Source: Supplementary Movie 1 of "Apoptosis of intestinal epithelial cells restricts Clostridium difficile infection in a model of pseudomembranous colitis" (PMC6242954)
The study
The authors grow primary intestinal epithelial organoids from mice in Matrigel, expose them to the C. difficile toxins TcdA or TcdB, and use mutant mice to test which host pathways shape the epithelial response. They also infect mice with live C. difficile.

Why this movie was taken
It compares wild-type organoids under four conditions, each labelled in its panel: Mock (top left), TcdA (top right), TcdB (bottom left) and FlaTox (bottom right). The methods give 1 µg/ml for each C. difficile toxin. FlaTox (anthrax PA plus LFn-FlaA) is a ligand for the NAIP5/NLRC4 inflammasome, used as a comparison. Grey is transmitted light; red is taken to be propidium iodide (PI), a DNA dye that cannot enter cells with intact membranes. Spinning-disk microscope, 10x dry objective; one frame every 15 min, printed clock 0 to 960 min (16 h). Scale bars 30 µm.

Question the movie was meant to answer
How do organoid shape and PI signal change over time in each condition, if at all, and do the conditions differ from one another?

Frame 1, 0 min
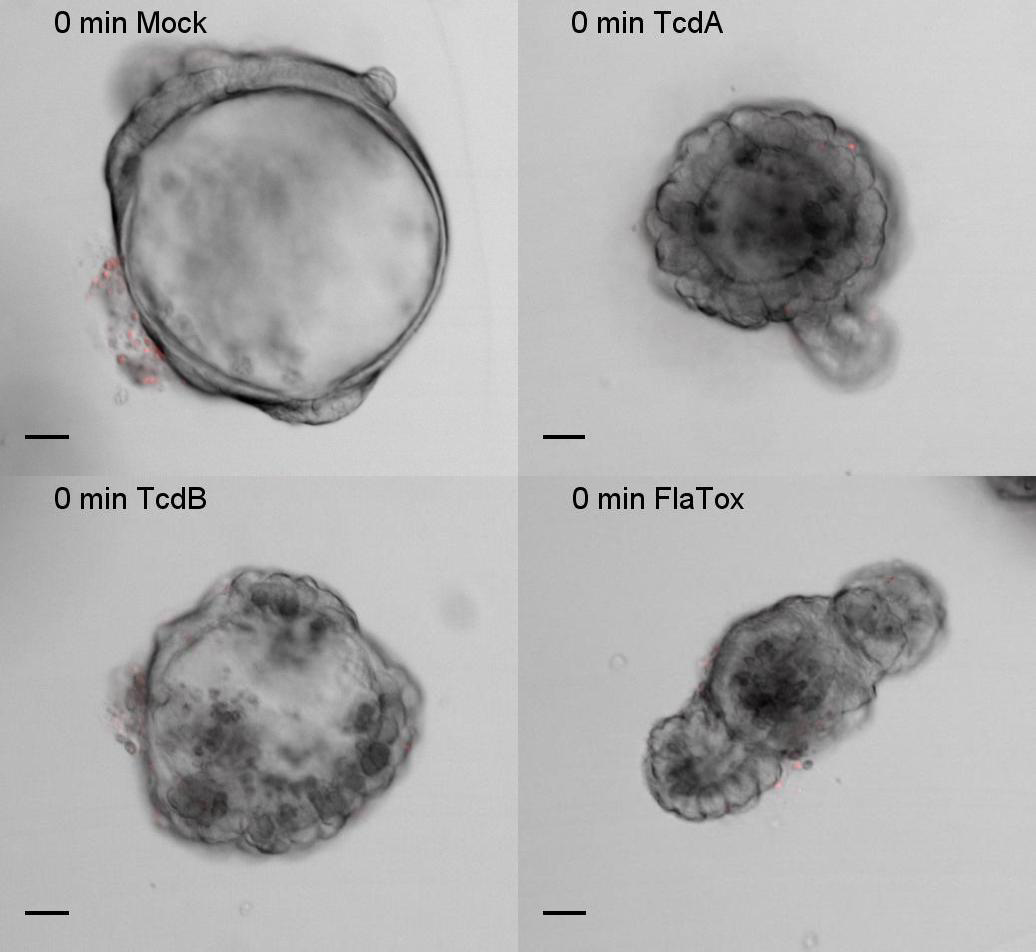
Each organoid is a closed, single-layered intestinal epithelium, normally with its apical faces toward a fluid-filled lumen and its basal faces toward the Matrigel. Stem cells in crypt-like buds renew the wall, and old cells are shed into the lumen. Tight junctions and cortical actomyosin hold the sheet together, so toxin added to the medium should meet the basolateral side first.

In other work, TcdA and TcdB enter by endocytosis and glucosylate Rho-family GTPases, undermining actin and junctions. FlaTox instead delivers flagellin to the cytosol, where NAIP5/NLRC4 activates caspase-1, leading to rapid lysis and expulsion of epithelial cells. The movie asks whether these routes produce different loss of shape and membrane integrity.

At 0 min all four epithelia are cohesive and almost free of PI. The mock wall is stretched thin around a large lumen; the TcdA wall is thick, with bulging basal cell outlines and one bud; the TcdB organoid has a wide lumen and dark cell clumps; the FlaTox organoid has a central body with two buds. PI marks mainly debris outside the walls, probably from earlier death or handling. Dark luminal material is probably shed cells, which an intact barrier may shield from PI. Because starting shapes differ, each organoid is its own best baseline.

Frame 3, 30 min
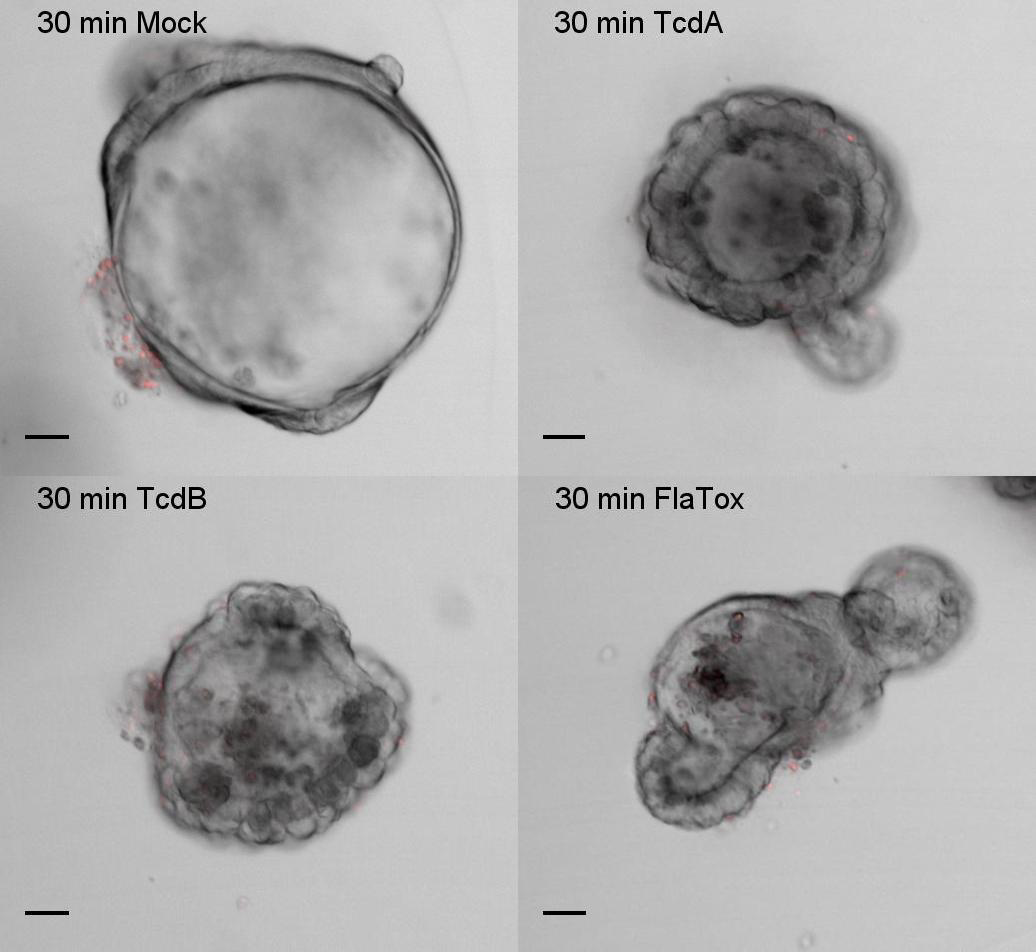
The FlaTox epithelium responds first. By 15 min its central lumen is already widening, and by 30 min the wall there is thinner, the adjoining bud has opened and the far bud has rounded up. The dark luminal mass has loosened, and some of its cells now carry PI. Inflammasome-triggered fluid entry and expulsion of lysing cells could explain this, though PI leaking in to reach older shed cells would look similar.

Mock and TcdA also enlarge slightly without new PI in their walls, so some swelling is probably ordinary ion-driven fluid secretion, which FlaTox may exaggerate.

The TcdB organoid expands slightly up to 15 min, then abruptly loses luminal volume: its wall relaxes into thicker, bulging cells, its outline dents, and faint PI appears inside. A breach that vents fluid and admits dye fits best. Early Rho inactivation could weaken junctions this soon, but organoids also deflate spontaneously, so one collapse cannot yet be assigned to toxin.

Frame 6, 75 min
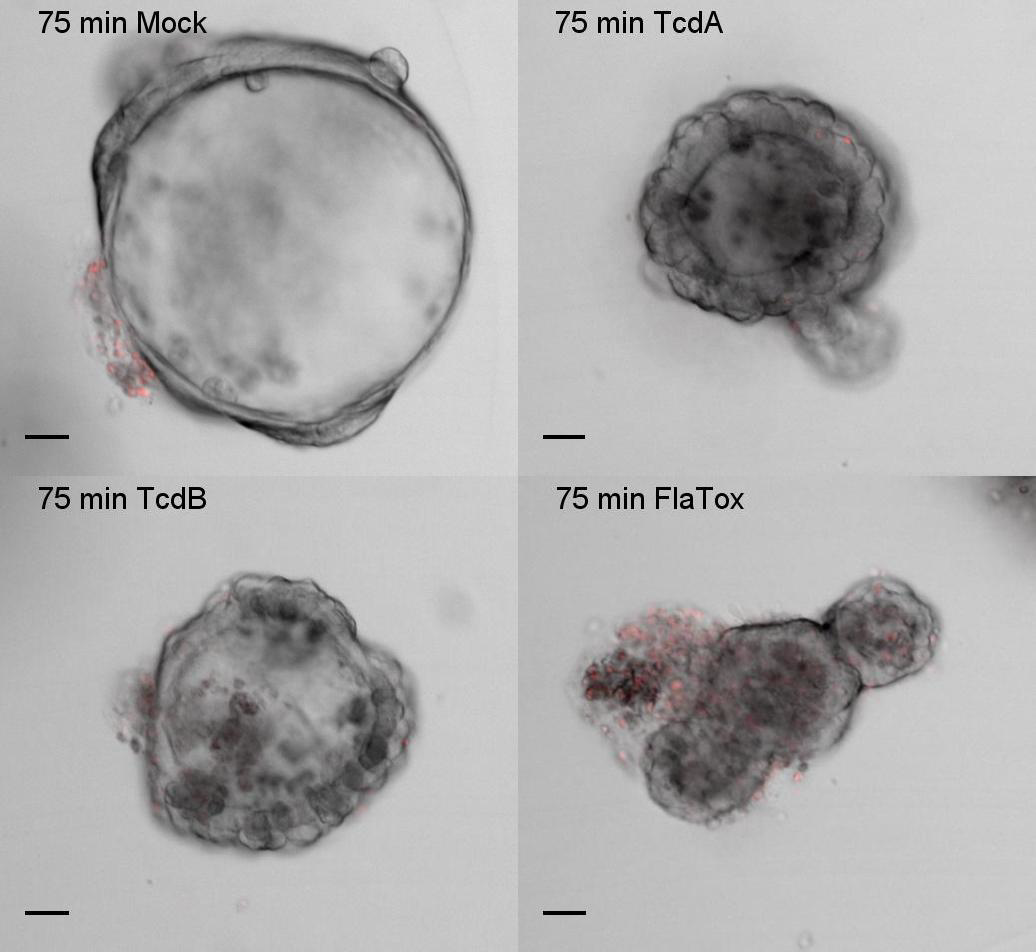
The FlaTox epithelium fails mechanically and then keeps losing cells. Between 30 and 45 min the wall of its swollen central body tears near the adjoining bud: the dark mass of shed cells lies outside, its cells now PI-positive, and the lumen has collapsed into a thick, crowded body. Luminal pressure on a wall weakened by dying cells probably drove this burst. By 60 min the far bud has also shrunk and its lumen filled with cells; by 75 min a second, paler cloud of PI-positive cells or remnants spreads beside the tear, and PI spots scatter through the body. This continuing death fits caspase-1-driven pyroptosis better than dye merely reaching old debris.

The TcdB organoid refills almost completely within one frame: by 45 min it regains about 98% of its starting projected area, then gives back some 6% by 60 min and holds there. Such a quick refill suggests that any earlier breach resealed, and the second, smaller dip suggests that its volume fluctuates, so these early collapses say little about toxin damage. TcdA stays essentially unchanged. Mock still swells, with a few rounded, PI-negative cells along its luminal face, probably ordinary shedding.

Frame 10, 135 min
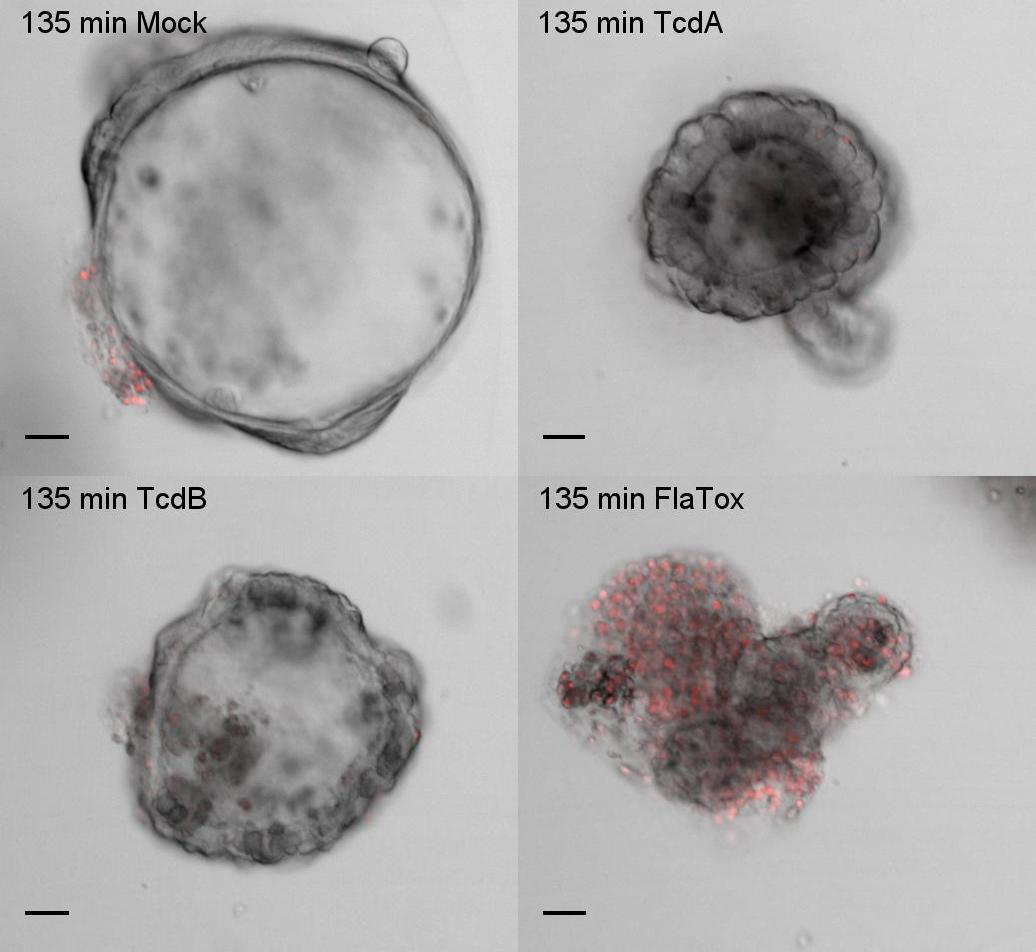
The FlaTox epithelium is now coming apart as a sheet. The pale cloud beside the tear grows steadily into a large dome of discrete, rounded cells, many with PI-positive nuclei, so it consists largely of dead cells rather than mere remnants. A second PI-positive mass gathers on the opposite flank. Between 105 and 135 min the crisp edge of the central body dissolves. The far bud instead keeps a sharp outline over most of its circumference, softening mainly near its neck while PI-positive cells gather inside it. Dying cells probably spill through the breach while neighbours lose adhesion. Gasdermin D pores, known downstream of caspase-1, could admit PI while leaving nuclei in place, though detached cells may also die secondarily.

Mock keeps enlarging slowly. TcdB refills faster, exceeding its starting projected area by nearly a tenth at 120 min before slipping slightly by 135 min; its lower wall stretches thinner and PI stays mostly in old luminal clumps with a few wall spots, so its epithelium can still hold fluid, supporting resealing. TcdA contracts by about 5% in area between 60 and 105 min and its lumen darkens, without appreciable new PI; this may be slight fluid loss or a focus change. Neither C. difficile toxin has yet caused widespread lysis.

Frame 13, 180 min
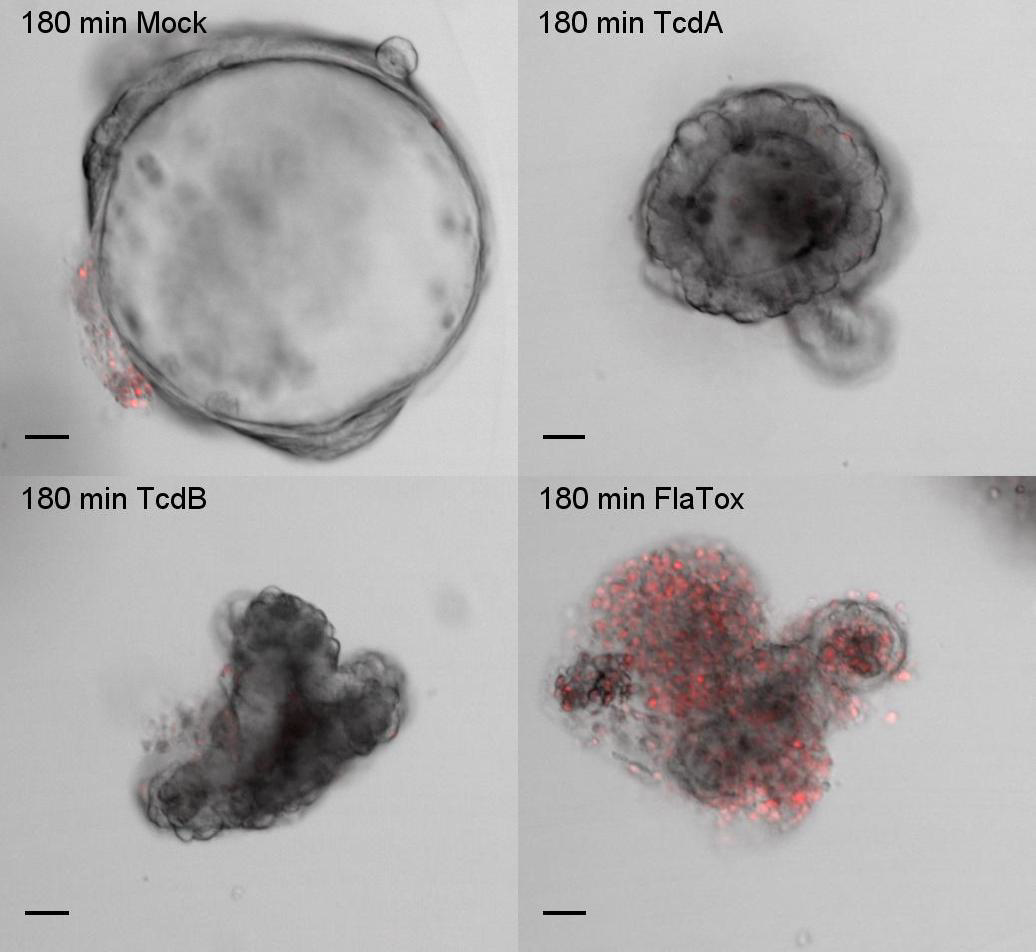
The TcdB epithelium now loses its luminal volume without widespread lysis. Its wall sags slightly by 150 min; by 165 min the thinner flank beside the debris buckles inward, and by 180 min the lumen is nearly gone, leaving a dense, three-lobed body with about 40% less projected area than at 135 min. Buckling first suggests that fluid escaped faster than the wall could shorten, probably through loosened junctions or a small tear, though no opening is visible. The thick, bud-like regions persist as lobes, their cells bulging basally as stretch is released. Sparse PI argues against mass membrane rupture. Rho inactivation weakening actin and junctions is plausible, but this organoid's earlier dips keep spontaneous deflation possible until we see whether it reseals.

In FlaTox, PI brightens in the dome and lower flank, so death continues. The far bud keeps a crisp outline around an increasingly PI-positive core, so dead cells probably collect inside a wall that still holds.

TcdA re-expands marginally and mock stays distended, so both still hold fluid. One cell in the mock wall now carries PI, an isolated death that leaves the sheet continuous.

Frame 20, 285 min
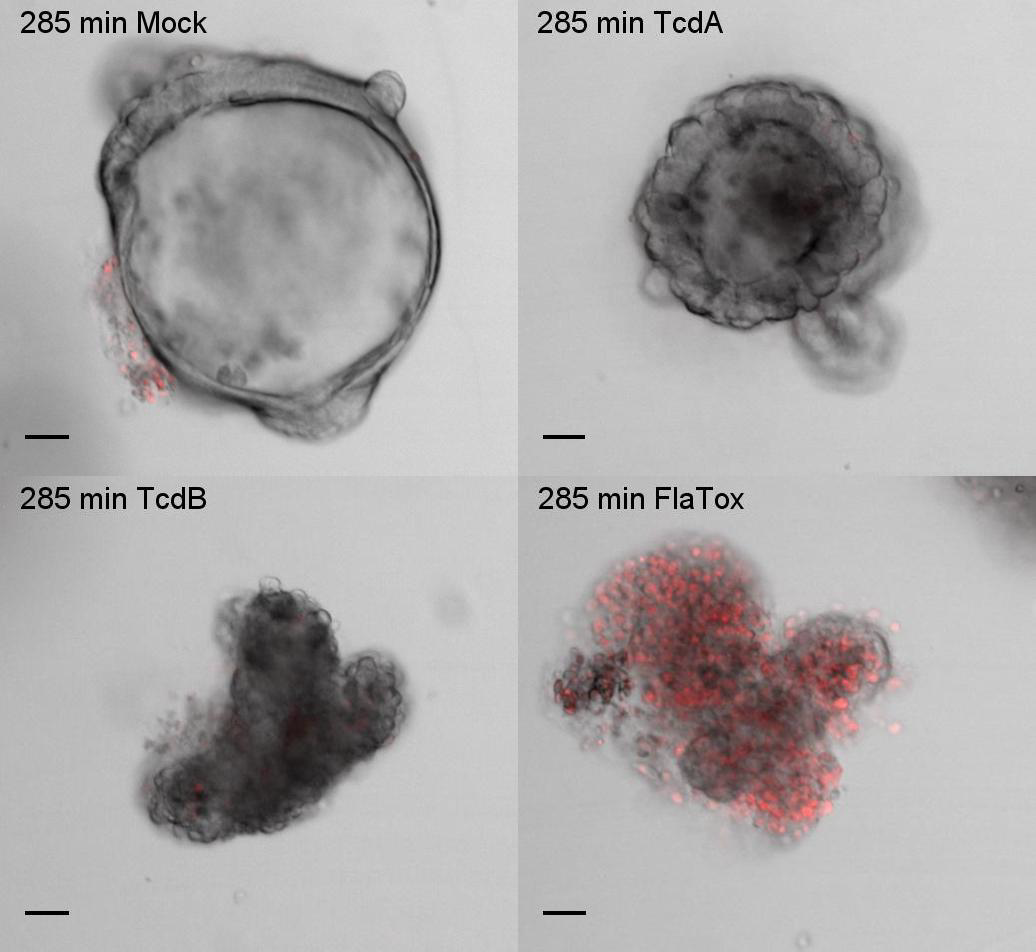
The mock epithelium now vents fluid on its own. It holds its volume to about 255 min, slackens slightly by 270 min, then its lumen narrows by nearly a fifth in diameter, from roughly 248 to 200 µm, by 285 min. Its wall thickens as stretch is released, most clearly in the upper region, yet the lumen stays rounded and PI in the wall remains limited to the one cell already marked. A brief leak that relieves pressure is likely, so volume loss alone is not a toxin signature.

The TcdB epithelium differs in the extent of its collapse and in what follows. It has almost no lumen and has stayed collapsed for 105 min, and its lobes lose their smooth basal contours as small rounded cells or blebs protrude, with only faint core PI and a few spots in one lobe. Loss of barrier and of cell cohesion, with little lysis, fits Rho inactivation better than simple venting, though neither Rho nor junctions are visible.

In FlaTox, the far bud's outline breaks up on its inner side as PI-positive cells fill it, while an arc of wall survives on the far side. TcdA remains cohesive and grows by about 7% in projected area, its luminal border slightly less distinct.

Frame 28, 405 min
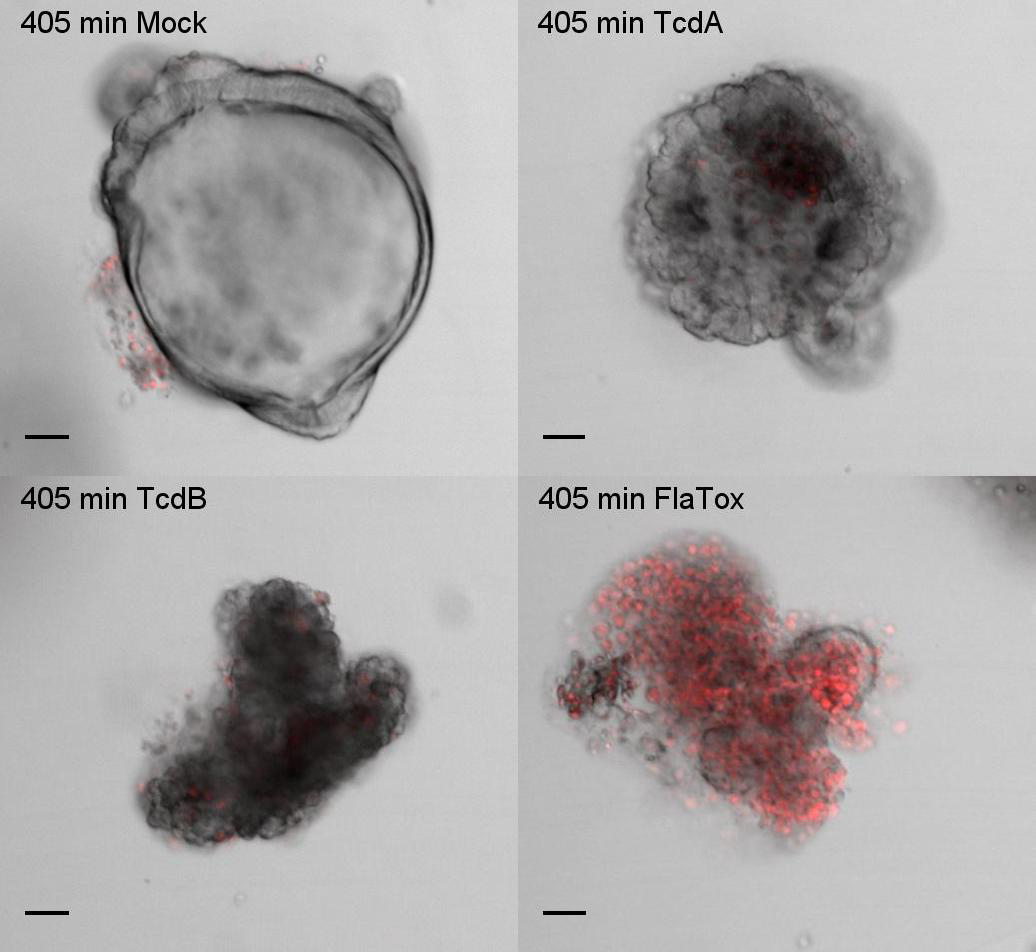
The TcdA epithelium now begins to fail, hours after FlaTox and TcdB. It stays a cohesive sheet to about 360 min, although its luminal border becomes ragged by 345 min; by 390 min that border blurs and PI enters the dark luminal mass, and by 405 min cell outlines extend across much of the former lumen while the bulging basal contour frays. The body does not collapse as TcdB did but continues to enlarge, by roughly a tenth in projected area since 285 min, so it loses wall organisation while swelling or spreading. The barrier has probably loosened, letting PI reach shed cells, although newly dying cells may contribute and a focal shift could exaggerate the blurring. In human colonic organoid monolayers, low doses of either toxin likewise weaken the barrier without significant necrosis (PMC10674794). Sparse PI in the wall still argues against mass lysis.

TcdB stays collapsed, gaining scattered PI spots along its lobes, so some cells now die slowly. FlaTox cells keep accumulating PI, most strongly in the far bud, where an arc of wall persists around the dead cells.

Mock narrows slightly and does not refill, so lack of refilling alone does not mark toxin damage; TcdB's lost lumen and frayed lobes distinguish it better.

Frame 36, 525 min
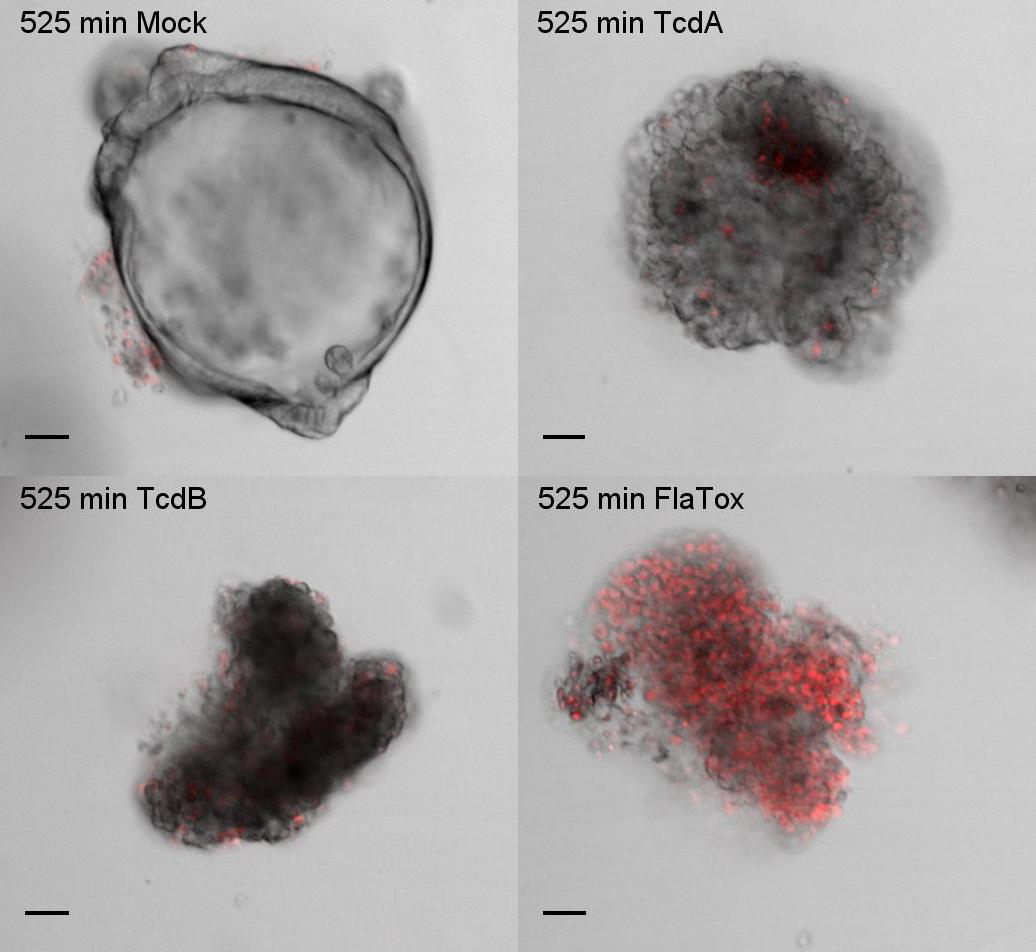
The TcdA epithelium keeps losing cohesion, and individual cells now begin to lose membrane integrity. Its basal contour frays into small rounded cells or blebs, the bud's outline blurs into the main body, and sparse PI-positive nuclei appear in the bud and wall from about 450–480 min, while the luminal mass stays PI-positive. Loss of adhesion before scattered death fits failing Rho-dependent actin and junctions, perhaps followed by death of poorly attached cells, though direct toxin killing is possible. TcdB follows the same pattern in a collapsed body: total PI roughly doubles, from a low level, as spots increase along its fraying lobes.

In FlaTox, the far bud's remaining arc of wall breaks up, mostly after 420 min, leaving loose cells around its PI-positive core. Overall PI rises by only about a tenth, so most lysis in view has probably already occurred.

Mock instead sheds cells while its wall stays continuous. A rounded cell appears at the luminal face near the lower pole by 420 min, and a small PI-negative group lies free in the lumen by 525 min. Its thick upper-left wall also arches outward into a small outpocketing of tall cells, perhaps an early bud; in other intestinal organoids, falling lumen volume favours crypt budding (PMC11999871). Lumen size holds, consistent with extrusion and sealing by neighbours; an intact barrier could also keep PI from these cells.

